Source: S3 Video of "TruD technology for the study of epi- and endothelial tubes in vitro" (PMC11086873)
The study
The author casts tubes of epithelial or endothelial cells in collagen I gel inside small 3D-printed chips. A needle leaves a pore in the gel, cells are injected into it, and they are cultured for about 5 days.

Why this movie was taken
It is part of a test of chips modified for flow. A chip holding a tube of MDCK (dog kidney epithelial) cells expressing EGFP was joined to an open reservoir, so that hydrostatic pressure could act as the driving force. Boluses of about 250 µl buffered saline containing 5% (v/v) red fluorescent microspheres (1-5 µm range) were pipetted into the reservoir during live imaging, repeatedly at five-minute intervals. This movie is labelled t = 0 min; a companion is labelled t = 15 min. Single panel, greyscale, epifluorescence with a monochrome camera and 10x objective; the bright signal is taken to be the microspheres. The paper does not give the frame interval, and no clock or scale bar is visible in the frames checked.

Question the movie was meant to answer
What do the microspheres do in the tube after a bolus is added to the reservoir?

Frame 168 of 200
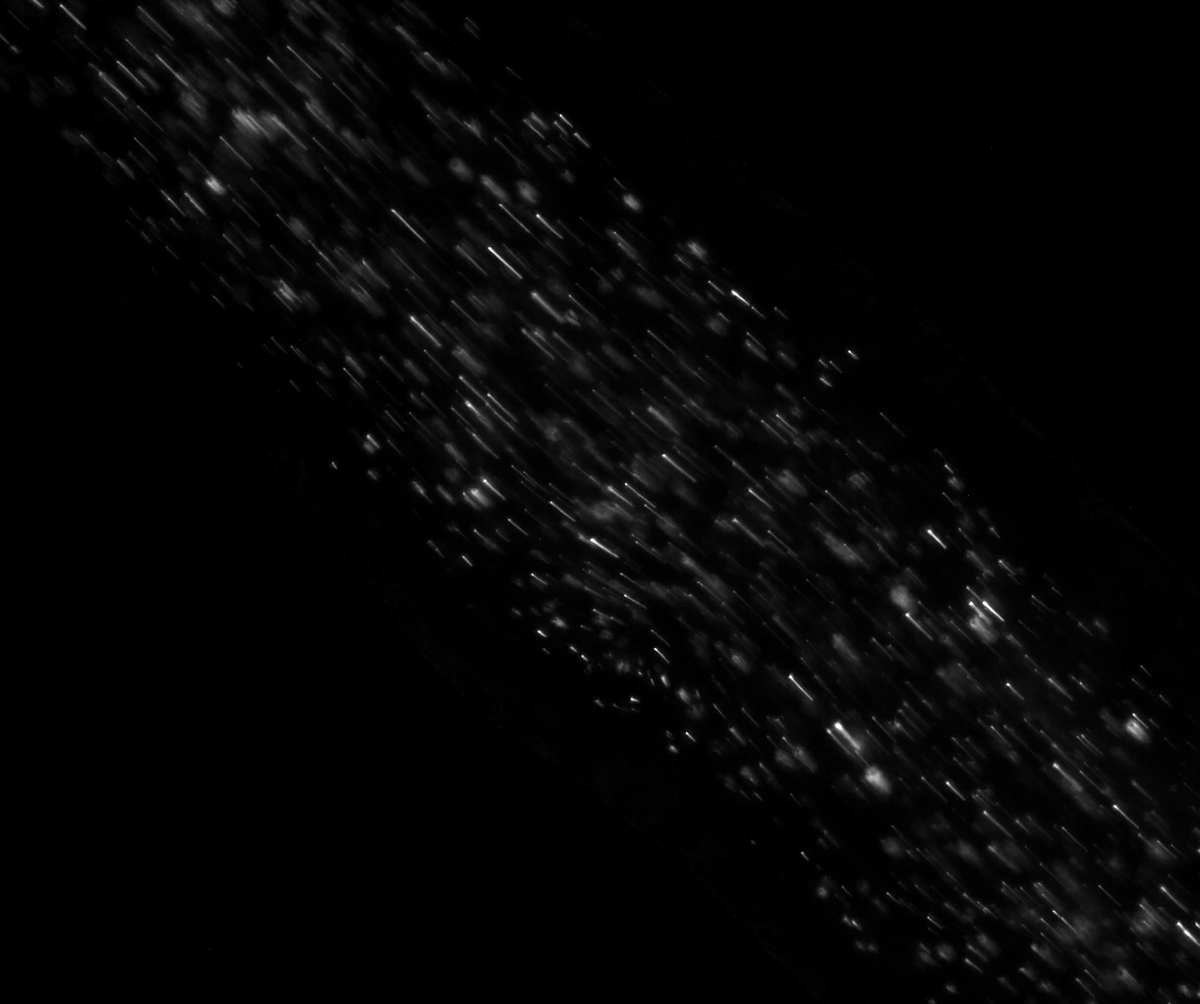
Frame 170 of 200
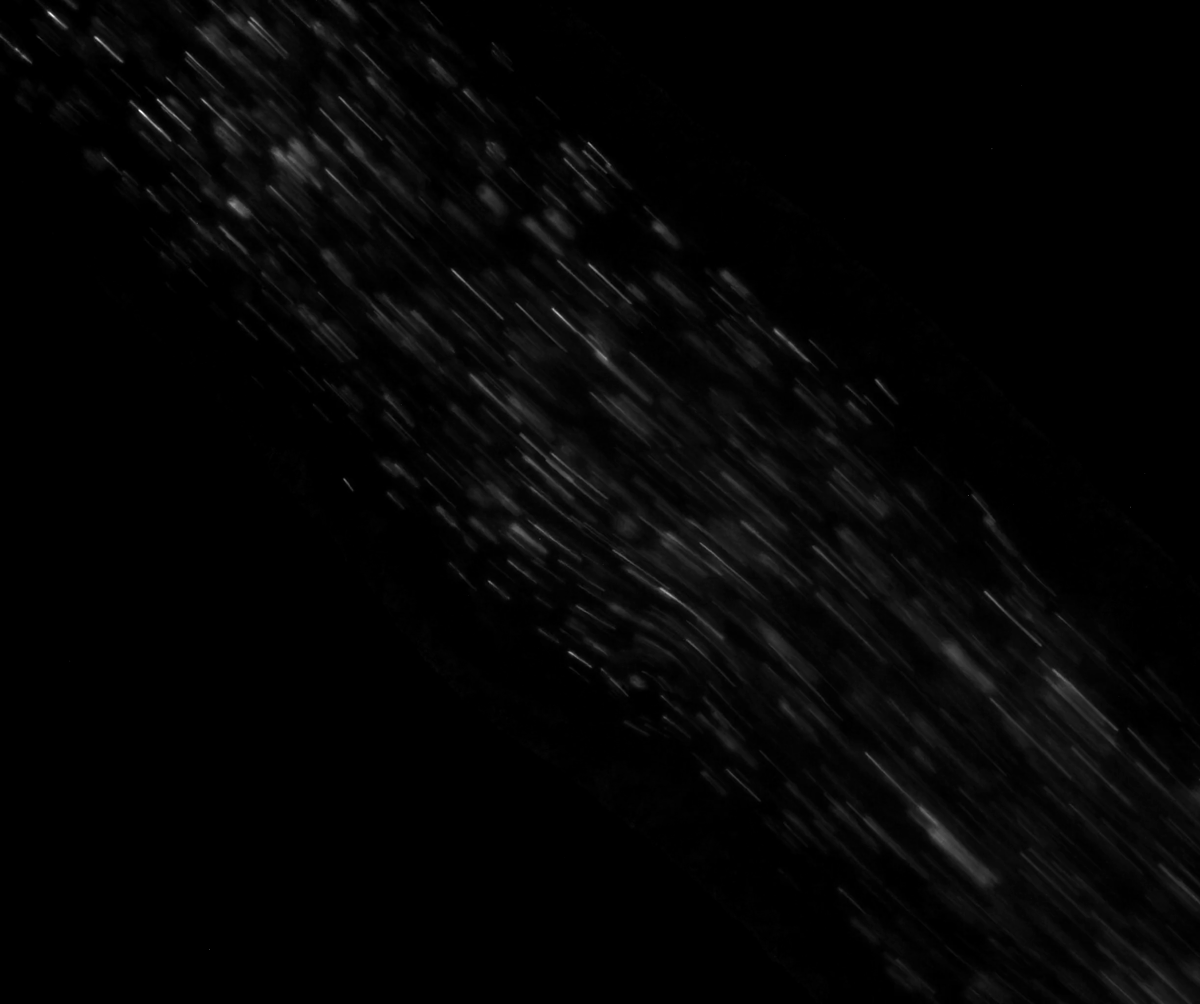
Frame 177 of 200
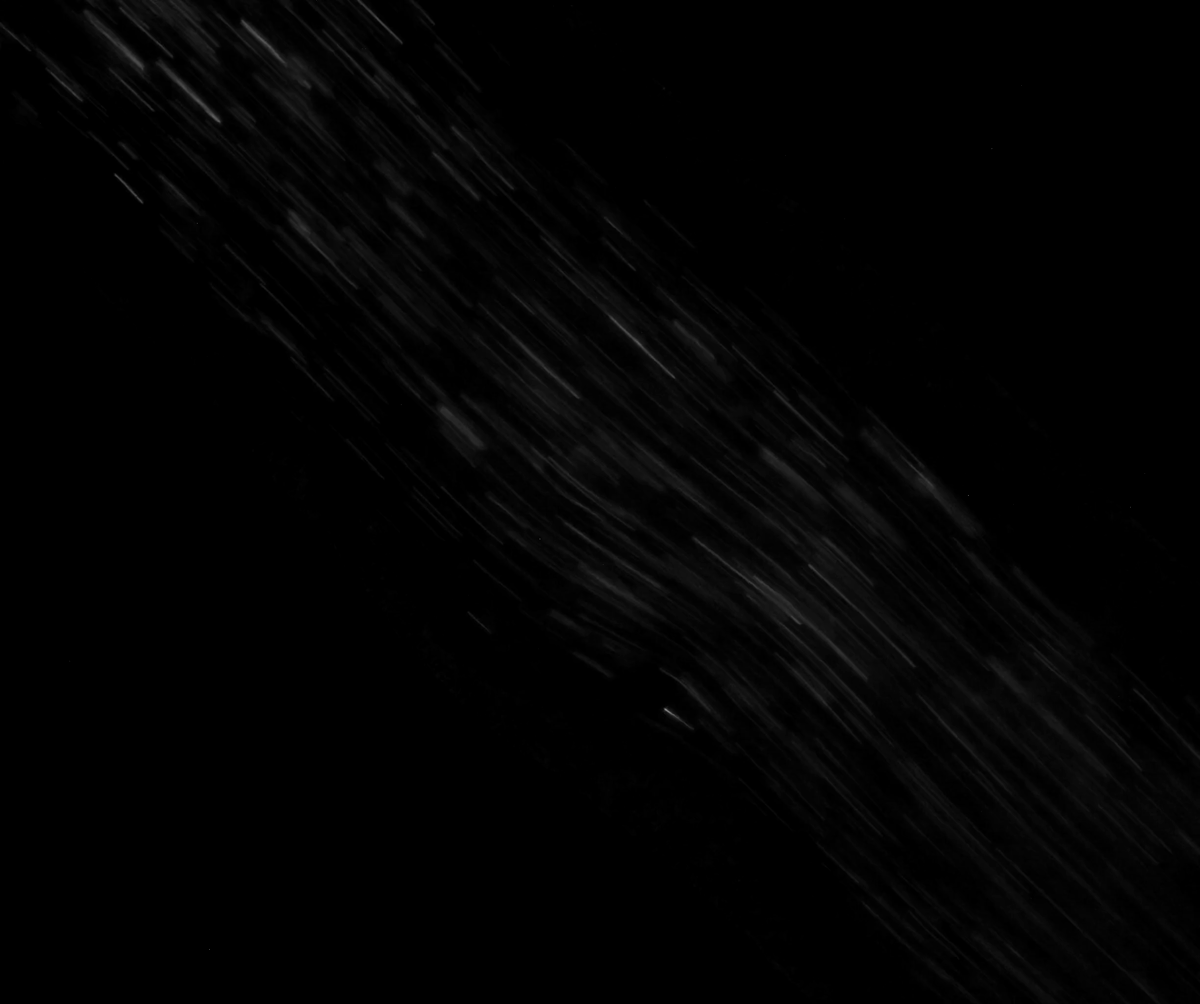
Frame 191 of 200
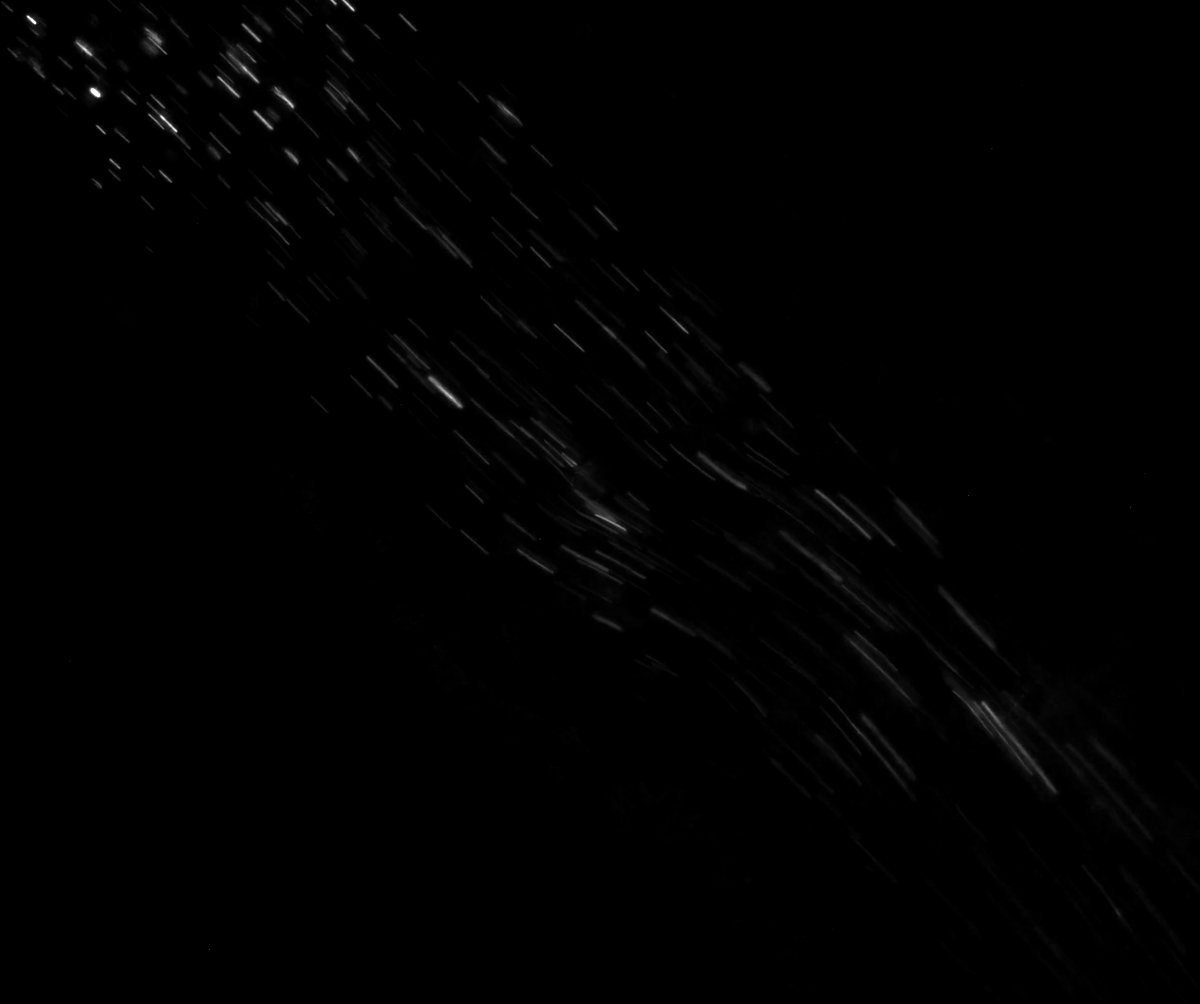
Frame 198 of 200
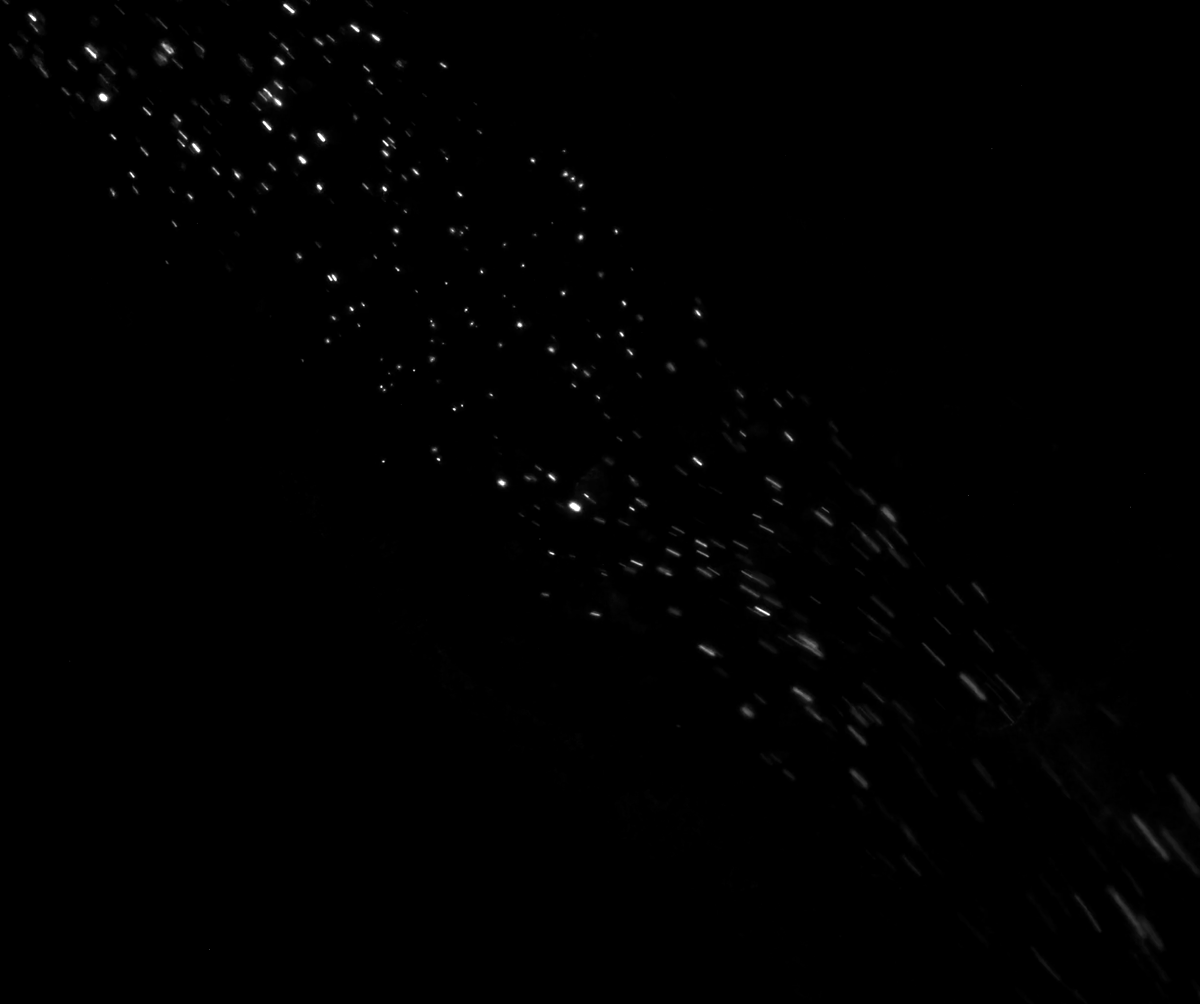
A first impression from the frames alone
Fluid leaves a short stretch of tubule in both directions while reversed flow fails. Seen: after the reversal, beads beyond the bulge keep long streaks while beads near the new inlet shorten to dots (191-194). By 198 the inlet dots edge back, the still zone has moved toward the bulge, and far beads still stream on. Beads across the full visible width agree. Established: in a rigid, sealed tube, volume flow must be equal along the length, and forward flow here was nearly even. Inference: the segment delivers fluid, either because a compliant gel wall recoils and squeezes the lumen or because bead-free fluid enters through or beside the epithelium. The two differ in one testable way: squeezing leaves bead concentration unchanged, while clear inflow lowers it along the stream. Over the last frames visible bead number hardly changes, which leans weakly toward recoil. If real, the tube acts as an elastic reservoir and its cells feel opposite shear at the same moment.

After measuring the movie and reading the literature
Beads stream both ways from mid-tube
In one recorded event, as reversed flow died away in a lab-grown kidney-cell tube, the visible beads spread toward both ends from a still zone that moved along the tube, although the tube's side walls did not move inward; the cause is untested.

The cause of this event cannot be tested with the published data: there is no depth information, pressure record, frame interval or rigid control. It was seen once, in one of two flow movies of one tube.

The event itself is real. A bolus of fluorescent beads runs through a tube of kidney epithelial cells, then the flow reverses and fades. Forward flow is even until frame 165. At the reversal (168/169) speed becomes uneven, 28 to 75 px/frame along the field. The gradient stays near 0.04 per frame or above while the mean flow dies. At frame 199 beads at the upper left move at -15 and those at the lower right at +27. The still point travels about 100 px per frame. Bead matching agrees, with 2-3% wrong sign.

The companion movie crosses zero flow many times without this. At similar slow speeds it keeps the usual curved cross profile and shows no sideways convergence, whereas the late S3 profile is flat. Tilt or analysis error is therefore an unlikely source.

The reader inferred that the segment delivers fluid, favouring elastic recoil. Recoil of a round tube fails. The stretch over 186-199 would roughly halve the area, but wall texture moves outward at the reversal and the tube remains about 2% wider. The bead-number argument also fails, because either mechanism reduces beads per length equally.

The pixels point to the unseen depth axis. Sideways convergence is 10-23% of the stretch late on, where a round, evenly leaking or contracting tube would give 50%. By continuity, the bead layer must thin vertically. Either bead-free fluid comes in above or below it, or the lumen flattens. A clear layer already in the lumen would do this without any net source, so 'the tube delivers fluid' is not established.

Evidence between these is mixed. Few beads are very slow, against flattening, but the whole speed spread is close to that of a filled flat gap. The flat profile and widening, lengthening walls suit flattening. Late frames are sharper, but most of that is lower bead density; about 1.5-fold remains after matching. Uniform seepage through an intact monolayer would need about 3 µm per frame, unlikely at ordinary frame rates.

The text read reports only that flow was visualised and the tube stayed intact; its figure shows one still. Papers on collapsible and elastic tubes cover related physics; none found describes this event.

The finding is a sound, unreported measurement with an unsettled and possibly mundane cause. Decisive steps: depth-resolved tracking with dye in the clear fluid, side-view wall imaging, repeats, and a rigid capillary.

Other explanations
1. Elastic recoil of a round swollen tube (first reader's favourite). For: the wall widens about 2% at reversal, so it is compliant. Against: stretch summed over 186-199 needs area to fall to about 0.53, and since 169 to about 0.3, but width stays about 2% wider. About 3%.
2. Vertical flattening (roof lowered, gel pressed). For: linear axial speed, flat cross profile absent in S4 controls, little sideways convergence, widening and lengthening walls, CV near that of a filled gap. Against: needs a 2-3-fold fall in height with only 2% widening; few very slow beads. About 30%.
3. Uniform seepage through an intact round monolayer. Against: sideways convergence less than half that expected; needed wall velocity R/2 x du/dx = about 3.3 µm/frame, implausible for a sealed MDCK layer unless frames are very long (interval unknown). Below 5%.
4. Density layering or settling. For: materials list gives microspheres of 1.3 g/cc (blue and orange-yellow; the red product is not identified). Against: simple exchange moves one layer one way, not both ways from a moving still point; few beads stick. Included in layered exchange.
5. Focal depth or tilt alone. S4 stuck beads go from sharp to ringed along the tube, so the field is tilted; this can scale speed but not reverse its sign in one-way flow, and S4 with the same tilt lacks it. About 3%.
6. Zoom, drift or splice. Wall strain about 0.001/frame against bead strain 0.038. Below 2%.

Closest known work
Nearest opened: PMC4193970 (by keyword), collapsible-tube flow model: area falls when outside pressure exceeds inside. Same: wall motion coupled to speed. Differs: steady computation at constant flow, no reversal or beads.
PMC8533031 (opened by keyword): elastic renal tubule under pulsatile pressure, impermeable model wall; no moving still point in the passages read.
PMC8188354 (opened by keyword): MDCK and kidney tubes in collagen I; deformation over days, not flow over seconds, in the passages read.
PMC6828769 (not opened; a check abstract): flow in a leaky porous-walled channel, theory.
PMC10121697 (not opened; a check abstract): particle gravity currents.
Left as new: only the measured travelling two-way still zone in one gel-cast cell tube. Six searches gave no match; that is a limited search.

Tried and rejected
- Side-wall recoil as the fluid source: walls move outward. A first wall test saturated in axial drift and was redone by chaining short blocks.
- Bead number as a recoil-versus-inflow test: either mechanism lowers beads per length equally; the count also depends on streak length.
- Sharpness as direct evidence of sheet thinning: a density-matched control cut the effect from about 3-fold to about 1.5-fold.
- Slow-bead fraction as proof against a filled gap: too weak (CV 0.32-0.41). An earlier match gated on the predicted speed was replaced.
- Repetition in S4: not found. S4 walls move inward about 2% as forward flow rises, opposite to S3 after reversal; one example each.
- Absolute speed and shear: frame interval unknown.
- The first PIV run failed for lack of memory and was repeated on a crop.

